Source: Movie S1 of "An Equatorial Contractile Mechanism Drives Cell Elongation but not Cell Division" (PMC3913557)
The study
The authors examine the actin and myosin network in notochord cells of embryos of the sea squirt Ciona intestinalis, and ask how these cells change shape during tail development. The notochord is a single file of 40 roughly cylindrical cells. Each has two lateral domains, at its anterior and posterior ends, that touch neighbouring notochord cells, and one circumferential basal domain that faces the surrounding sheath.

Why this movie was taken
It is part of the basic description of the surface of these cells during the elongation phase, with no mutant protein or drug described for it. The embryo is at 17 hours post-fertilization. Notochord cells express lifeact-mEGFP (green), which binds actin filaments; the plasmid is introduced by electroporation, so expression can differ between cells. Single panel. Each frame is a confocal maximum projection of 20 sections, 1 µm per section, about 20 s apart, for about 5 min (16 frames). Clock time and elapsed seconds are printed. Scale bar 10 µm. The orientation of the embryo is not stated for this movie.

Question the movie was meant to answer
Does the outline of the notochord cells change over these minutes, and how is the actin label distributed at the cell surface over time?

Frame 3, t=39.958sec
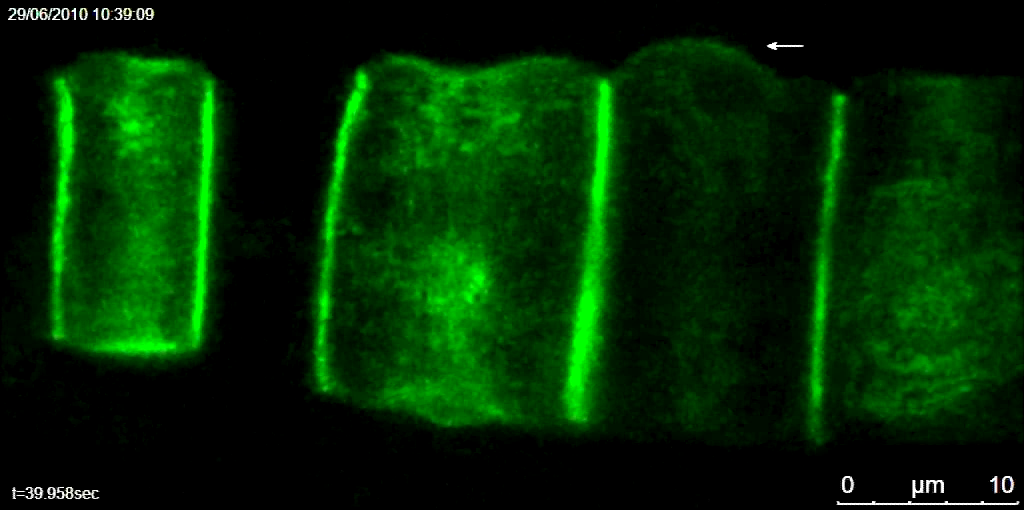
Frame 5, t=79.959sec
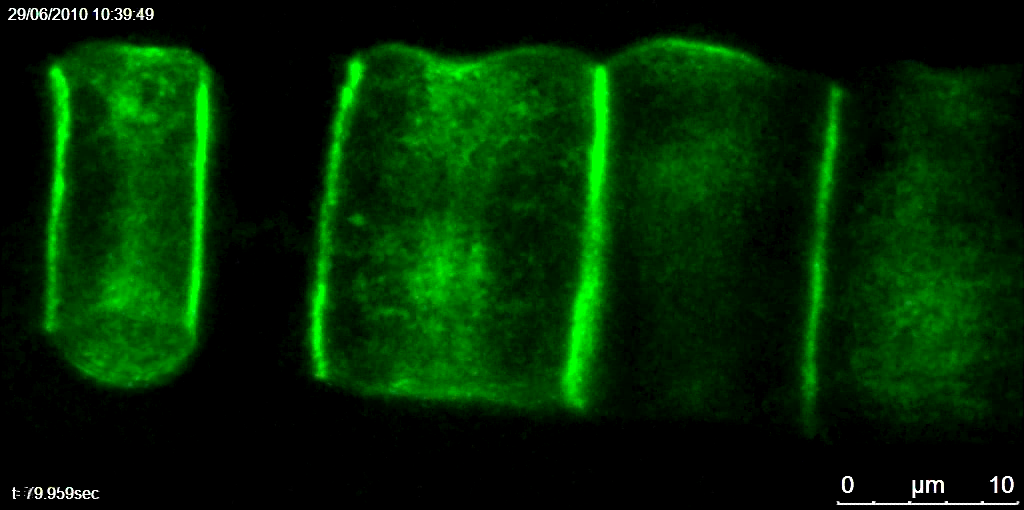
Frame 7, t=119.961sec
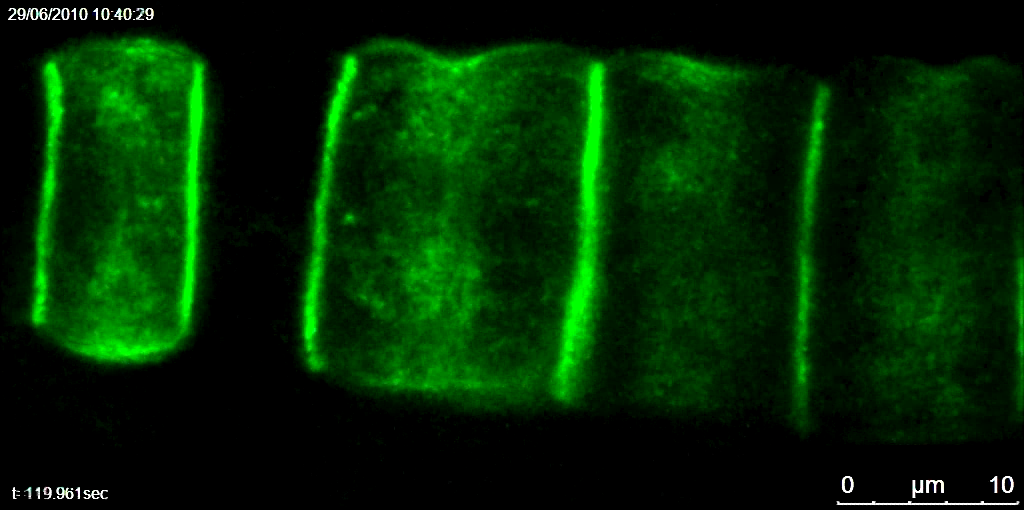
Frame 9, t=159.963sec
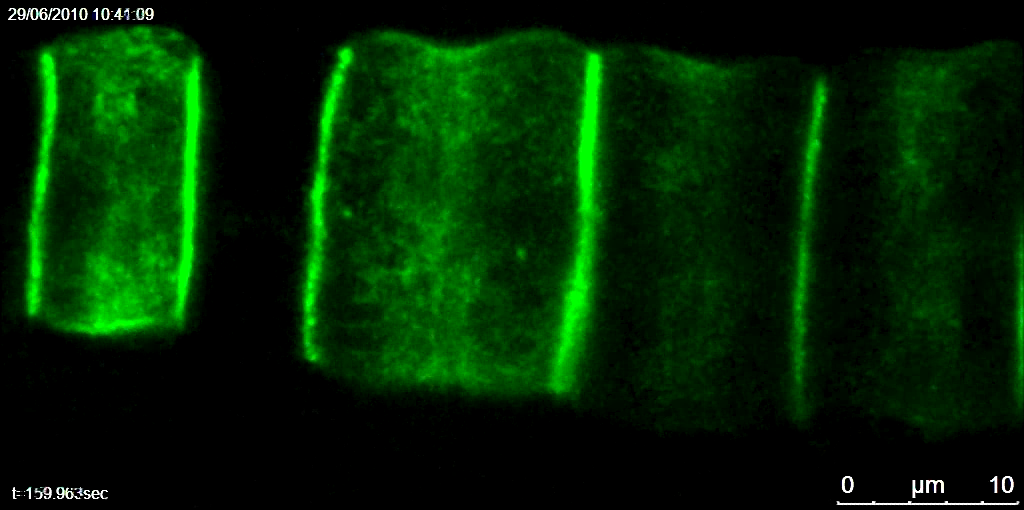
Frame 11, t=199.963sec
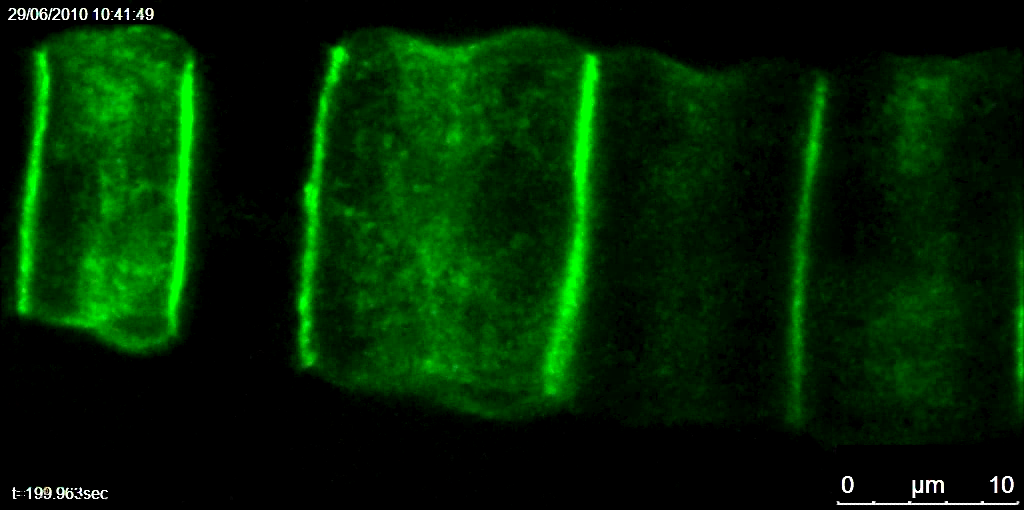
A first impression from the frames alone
Notochord cells repeatedly bleb on their basal surface during elongation, against the surrounding sheath. Seen: basal edges dome outward within about one 20 s interval, start with a thin dim lifeact rim, gain actin, then sink over about 40-100 s. The third cell domes at 40 s, the isolated cell at 80, 180 and 300 s, and the brightest cell near 200 and 260 s. Established: fast swelling with little cortex followed by slower actin-rich retraction is the bleb cycle of other cells. The background describes only an actin and myosin network and cell shape change, so pressure-driven blebbing in cells of an intact embryo is not expected from it. Inference: cortical tension pressurises the cytoplasm, and blebs form where cortex, membrane attachment or sheath yields. Phototoxicity or lifeact overexpression could also cause it.

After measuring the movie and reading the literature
Notochord cells bleb during elongation: already reported
The surfaces of three sea squirt notochord cells really do bulge out quickly and, in most cases, sink back more slowly with actin gathering at the bulge, but this is the very result the movie was published to show.

Not tested: none of the opened movies has a membrane marker, a pressure measurement or a myosin inhibitor, so the cause of the bulges is inferred.

Notochord cells of the sea squirt embryo lie in a single file inside a sheath. In this recording I counted six bulges on the basal surfaces of all three cells that could be measured. Four of the six are followed through a fall, and each of those four gains actin after its first frame; of the other two, one starts in the last frame and one has not sunk by the end. Two are large. The third cell's upper surface stands 2.84 um above the line joining its wall ends at 40 s and 1.11 um at 140 s, with actin strongest at 100 s. The isolated cell's lower surface reaches 3.71 um at 100 s, with actin strongest at 140 s.

Drift or rolling does not explain this: heights are measured against each cell's own walls, and the opposite edges of the two brighter cells vary by 0.30 and 0.48 um against 1.5-2.4 um for the doming edges. The haze in frame 2 is best read as movement during that stack and should not be counted.

Some measurements weaken the general claim. Height predicts later actin in two of three doming edges but not in the brightest cell, and one steady edge brightens without doming. One cell edge in Movie S4 shows no dome in six minutes, and S5, S6 and S8 show none by eye. Movie S2, Nomarski without fluorescence, shows one dome. Light damage or the probe is therefore unlikely as the main cause, but not excluded.

The sequence is that of a bleb, and I hold that at about 93% for the large domes; pressure as the driver at about 80%.

None of this is new. Movie S1 is titled 'Blebbing and recruitment of actin at the bleb', and the authors' arrow marks the dome. Figure 3A shows this cell and event, and Figure 3B plots height and actin in the same order. The text gives 27 s inflation, 182 s retraction, no cortical actin during inflation, and suggested pressure as the cause, with 0.42 blebs per cell per minute in 42 cells. The reader thought it unexpected only because the background left it out. A possible preference for one side, five domes in two cells, is contradicted as a common side by the third cell.

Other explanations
1. Rolling or drift of a static irregular cell: about 1%. Height is measured against each cell's own walls and 2 of 2 opposite edges stay steady.
2. Stack-motion or focus artefact: explains frame 2; about 1% for the two large domes, which last several frames. The small domes of C1 (180 s) and C2 are less secure.
3. Real blebs provoked by laser or lifeact: about 5%. Against: one Nomarski dome, a dome in the dim third cell, published rates of 0.36-0.46 per min across stages. Not excluded: I did not find a low-dose test or whether the Nomarski embryo carried a plasmid, and S4 with another probe shows none on one edge.
4. Actin-driven protrusion: unlikely; in C3 and C1 (80 s) rim actin peaks after maximal height, though 20 s steps could miss early actin.

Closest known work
PMC3913557 (opened; source) is nearest: same movie, same cell, same event, same interpretation. What is left as new: nothing of substance. PMC3913556 (opened): editorial synopsis describing the same two-part bleb cycle. PMC3989058 (opened): review with the same cycle of actin-free growth driven by pressure, then cortex assembly and contraction; cells and role differ. PMC4632591 (not opened; abstract): model of bleb retraction by cortex re-forming.

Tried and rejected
- A 6.6 um dome in C1 and 3.5 um in C2 at 20 s: rejected as the frame 2 fringe.
- C3 lower edge, up to 4.25 um at 180 s: too close to background.
- Threshold check: 40 s value contaminated by the arrow; threshold 20 failed because the dim cell falls below it.
- Rim brightness as a bleb marker: rejected, since C1 top brightens from 65 to 205 without doming.
- Retraction shorter than the published mean (about 80-100 s in C3, about 40 s in C1): dropped; few events, 20 s steps, and Fig 3B's example has also mostly fallen by about 160 s.
- S2 edge tracking: absolute position is affected by drift and jumps, so only the difference from flanks is used, and it covers one dome.

